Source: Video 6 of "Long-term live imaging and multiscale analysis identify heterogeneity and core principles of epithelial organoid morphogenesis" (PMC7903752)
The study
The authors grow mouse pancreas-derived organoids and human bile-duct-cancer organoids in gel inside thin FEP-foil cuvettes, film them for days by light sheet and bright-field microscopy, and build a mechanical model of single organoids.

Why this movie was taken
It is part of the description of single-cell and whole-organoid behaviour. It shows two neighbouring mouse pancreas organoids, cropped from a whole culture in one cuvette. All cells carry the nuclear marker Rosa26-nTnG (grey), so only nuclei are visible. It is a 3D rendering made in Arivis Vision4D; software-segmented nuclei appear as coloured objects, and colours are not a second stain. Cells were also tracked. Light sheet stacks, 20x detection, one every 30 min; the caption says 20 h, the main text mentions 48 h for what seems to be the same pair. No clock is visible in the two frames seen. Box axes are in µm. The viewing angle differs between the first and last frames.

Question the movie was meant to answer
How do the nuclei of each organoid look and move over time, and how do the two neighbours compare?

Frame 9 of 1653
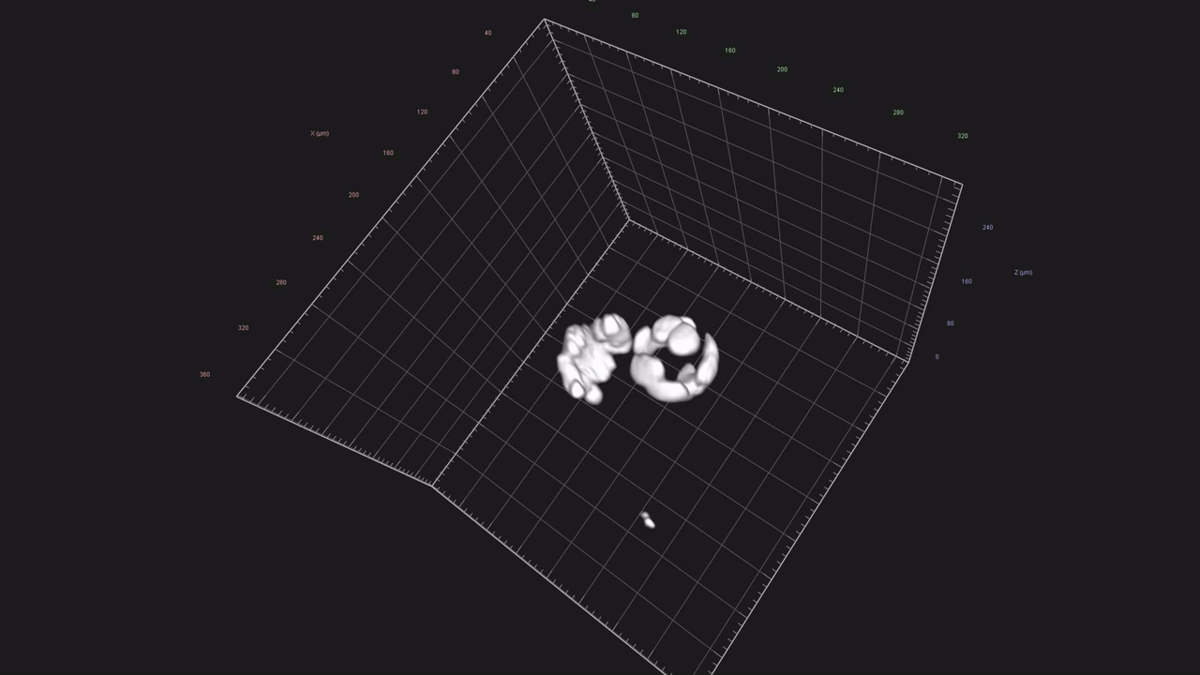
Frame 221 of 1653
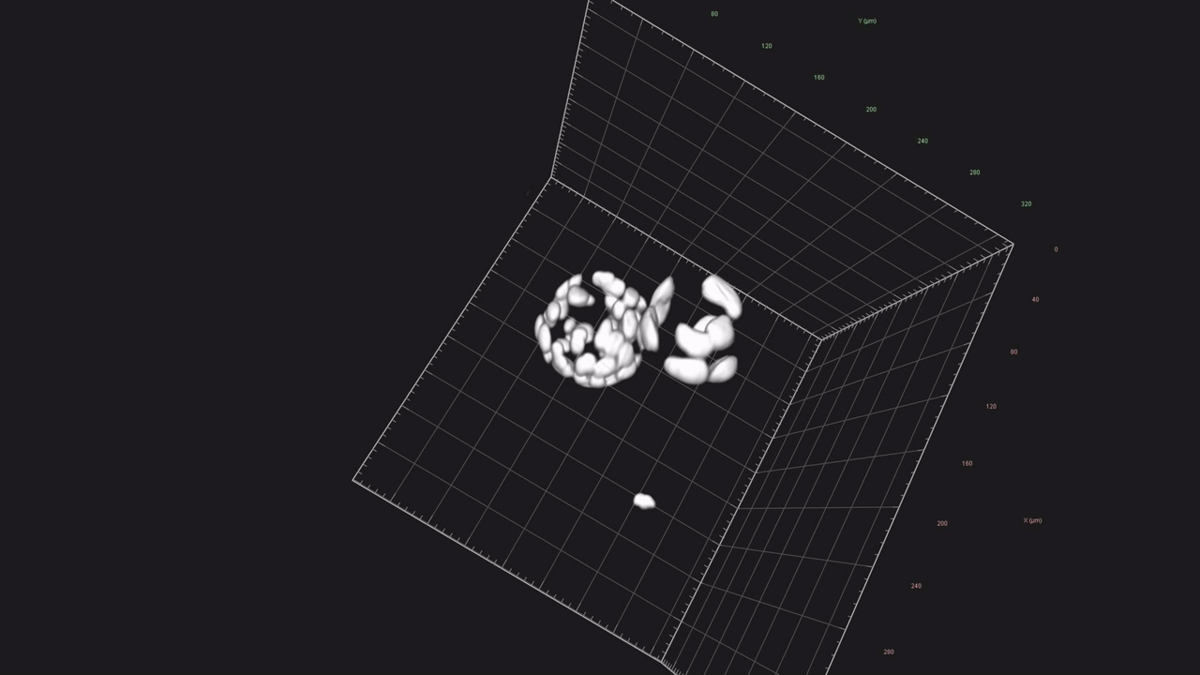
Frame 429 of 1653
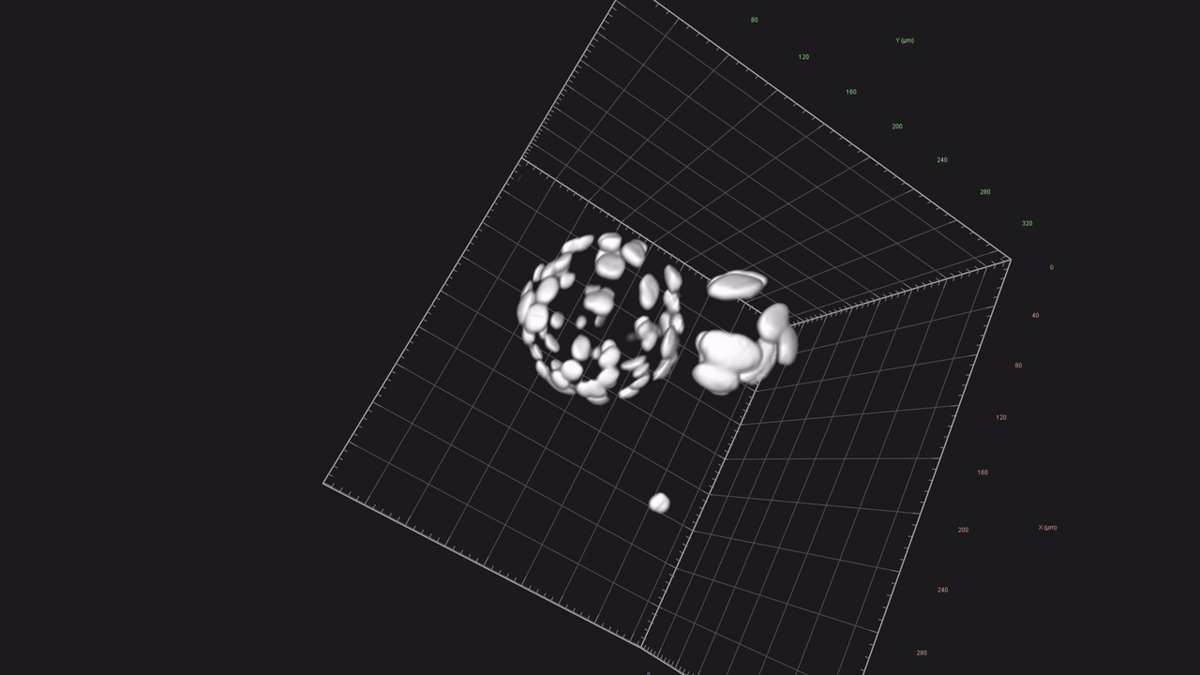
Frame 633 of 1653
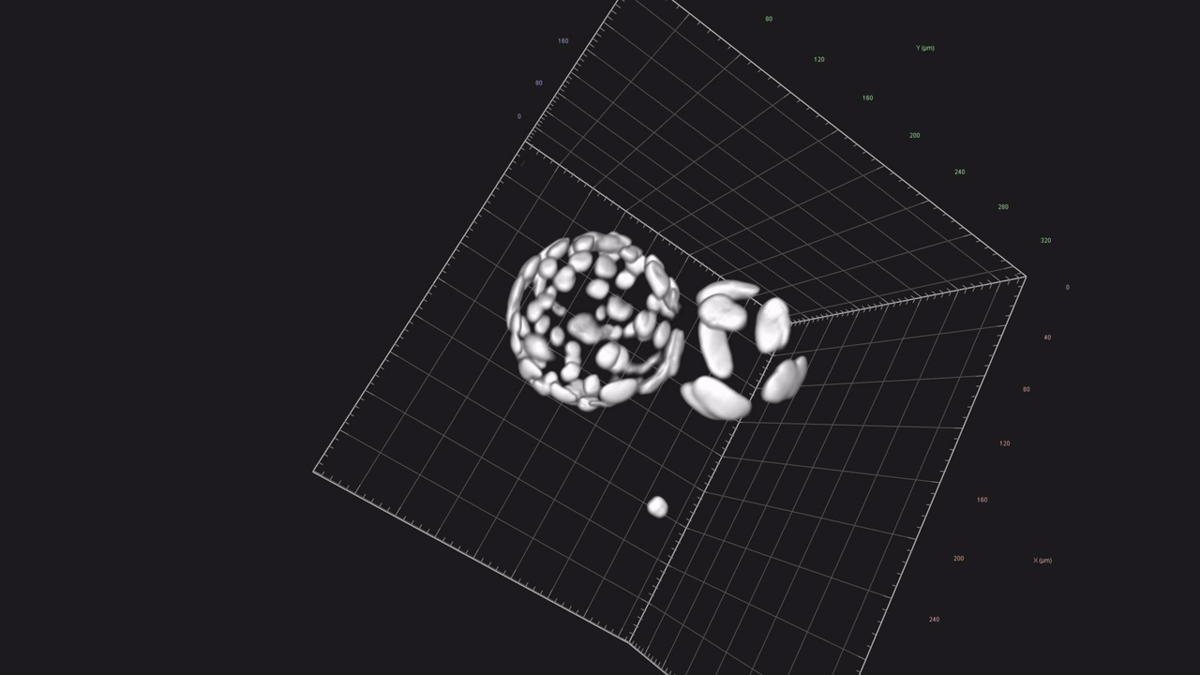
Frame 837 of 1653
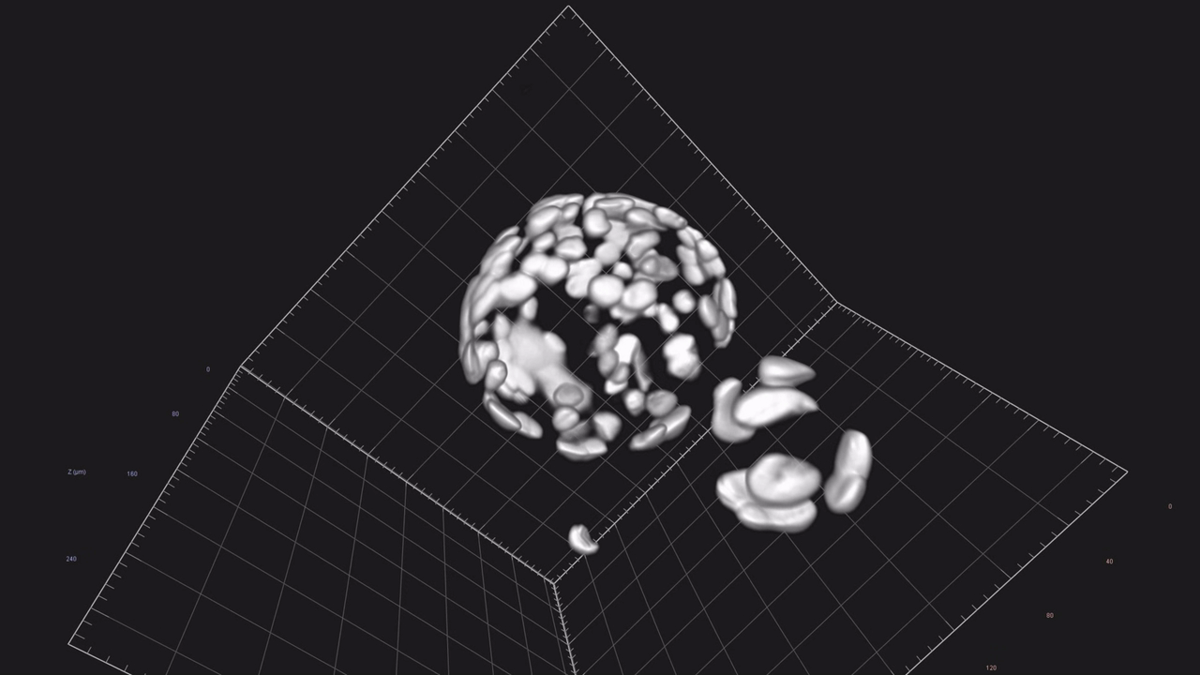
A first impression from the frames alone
Few, very large, curved nuclei that do not clearly multiply over the whole recording. Seen: about eight to ten nuclear objects, some up to about 40 µm long and bulky in more than one dimension, persist beside an organoid of the same culture with many small nuclei. Inference: polyploid, arrested or senescent cells, or a different cell type. Some objects are alternately cut into two, so part of the size is touching nuclei, but several remain single and large from several viewing angles.

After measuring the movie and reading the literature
Organoid with few, giant nuclei barely divides
In one pair of touching mouse pancreas organoids, one shows about nine large nuclear objects at the start and seven to nine at the end while its neighbour gains many small ones; the paper already reports this for the same pair, and the film cannot show why.

The cause is untested: DNA content, cell borders, S-phase entry and senescence or lineage markers were not recorded for this pair, so neither polyploidy nor arrest can be claimed from the movie.

What is seen concerns one organoid of one pair. Two mouse pancreas organoids lie in contact. One starts as a clump and swells into a sphere with many small nuclei. The other starts as a ring of large nuclei and keeps that form. Counted by hand, the second shows nine segmented objects early, nine or ten in the middle and about seven to nine late (11 time points, one dipping to six or seven). A script over 76 frames gives 7.8±0.9 early and 7.2±0.4 late, then 5.6±0.9 in the last block. The trend is slightly downward; merging in the segmentation accounts for part of it, and loss of a nucleus is not excluded. The same script sees the neighbour rise from 26 to 61 visible nuclei, so it can detect growth.

The longest objects are about 41-50 µm, against a neighbour median of about 14-18 µm, on an approximate scale. The fairer published figures are 52 and 32 µm for longest axes. Several bodies remain single in the unsegmented rendering. At least one long object is two-lobed and is sometimes cut in two, so part of the size may be touching nuclei.

Two cautions concern the film. Its coloured half plays the data backward and then forward, so those frames are not extra time. Roughly 38 h is shown, if every stack is included, which fits neither the caption nor the text.

I tested whether the large nuclei grow without dividing. They appear to, about 1.8-fold in area, but the neighbour's nuclei and a debris particle also enlarge, so this says nothing about DNA content. A paper on mouse pancreas organoids found essentially normal chromosome numbers, yet that method samples only dividing cells.

The source paper already states the finding for this same video: small organoids with large nuclei show fewer divisions and less movement, and the caption repeats the nuclear size difference. Figs. S6 and S8 show similar organoids, as does Video 1 by eye; division was not tested there. Fig. 3's slow organoid grew from 8 to 107 nuclei over 6 days, a warning against calling this one permanently arrested. A look-alike in Fig. S8 is marked as rotating, while this one is described as not rotating.

The contrast is real, ordinary within this study and already in print. Only its cause is open.

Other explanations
1) Touching ordinary nuclei joined by rendering or segmentation: true for some coloured objects and perhaps for at least one long grey body. Against it as the whole explanation: intact bodies and seams in checks. About 0.1 as the whole; no membrane label to settle it.
2) Bright reporter with a fixed display threshold inflating the surfaces: the look-alike in Fig. S8 is displayed saturated. Not testable without raw data. About 0.1 as main cause, about 0.5 as contributor.
3) Polyploid nuclei: for, large in more than one dimension. Against, apparent growth is not specific, and mouse pancreas organoids were reported with essentially normal chromosome numbers, though spreads miss non-dividing cells. About 0.2.
4) Arrested or senescent cells with normal DNA content and spread nuclei: fits equally, no marker. About 0.25.
5) Different cell type or differentiation state: fits, no marker. About 0.2.
6) Perspective: unlikely, because the contrast persists as the camera turns; not corrected for numerically.

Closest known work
PMC7903752 (opened, the source): the same pair, same size contrast, fewer divisions. Left as new: only a per-frame count of the small organoid and the note that the colour pass replays the data; no new biology. PMC3801438 (opened by keyword, Huch 2013): mouse pancreas organoids, chromosome numbers essentially normal after more than 5 months; not per organoid or per nucleus. PMC7043048 (opened by keyword): human pancreas organoids; the returned passage was methods only. PMC9388485 and PMC11058795 (abstracts only): light-sheet intestinal organoids with nuclear segmentation; senescence in mouse hepatocytes and hepatocyte-derived organoids.

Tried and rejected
Growth without division, as endoreplication would predict: the four largest projected areas rise 1482 to 2718 px (1.8-fold), but the neighbour's median nuclear area rises 356 to 519-544 px (about 1.5-fold) and the debris particle 338 to about 655 px before the boundary drops it. Not specific; no evidence for extra DNA.
An automatic circle fit for the organoid border failed at some early frames (1342, 1360) and was replaced by hand-keyed circles; the last block still undercounts compared with the hand count (5.6 against 6-8).
Volumes were not computed because surfaces are thresholded. Six literature searches beyond the one for Huch 2013 returned no direct match for giant nuclei in pancreas organoids (36 include liver and imaging queries).

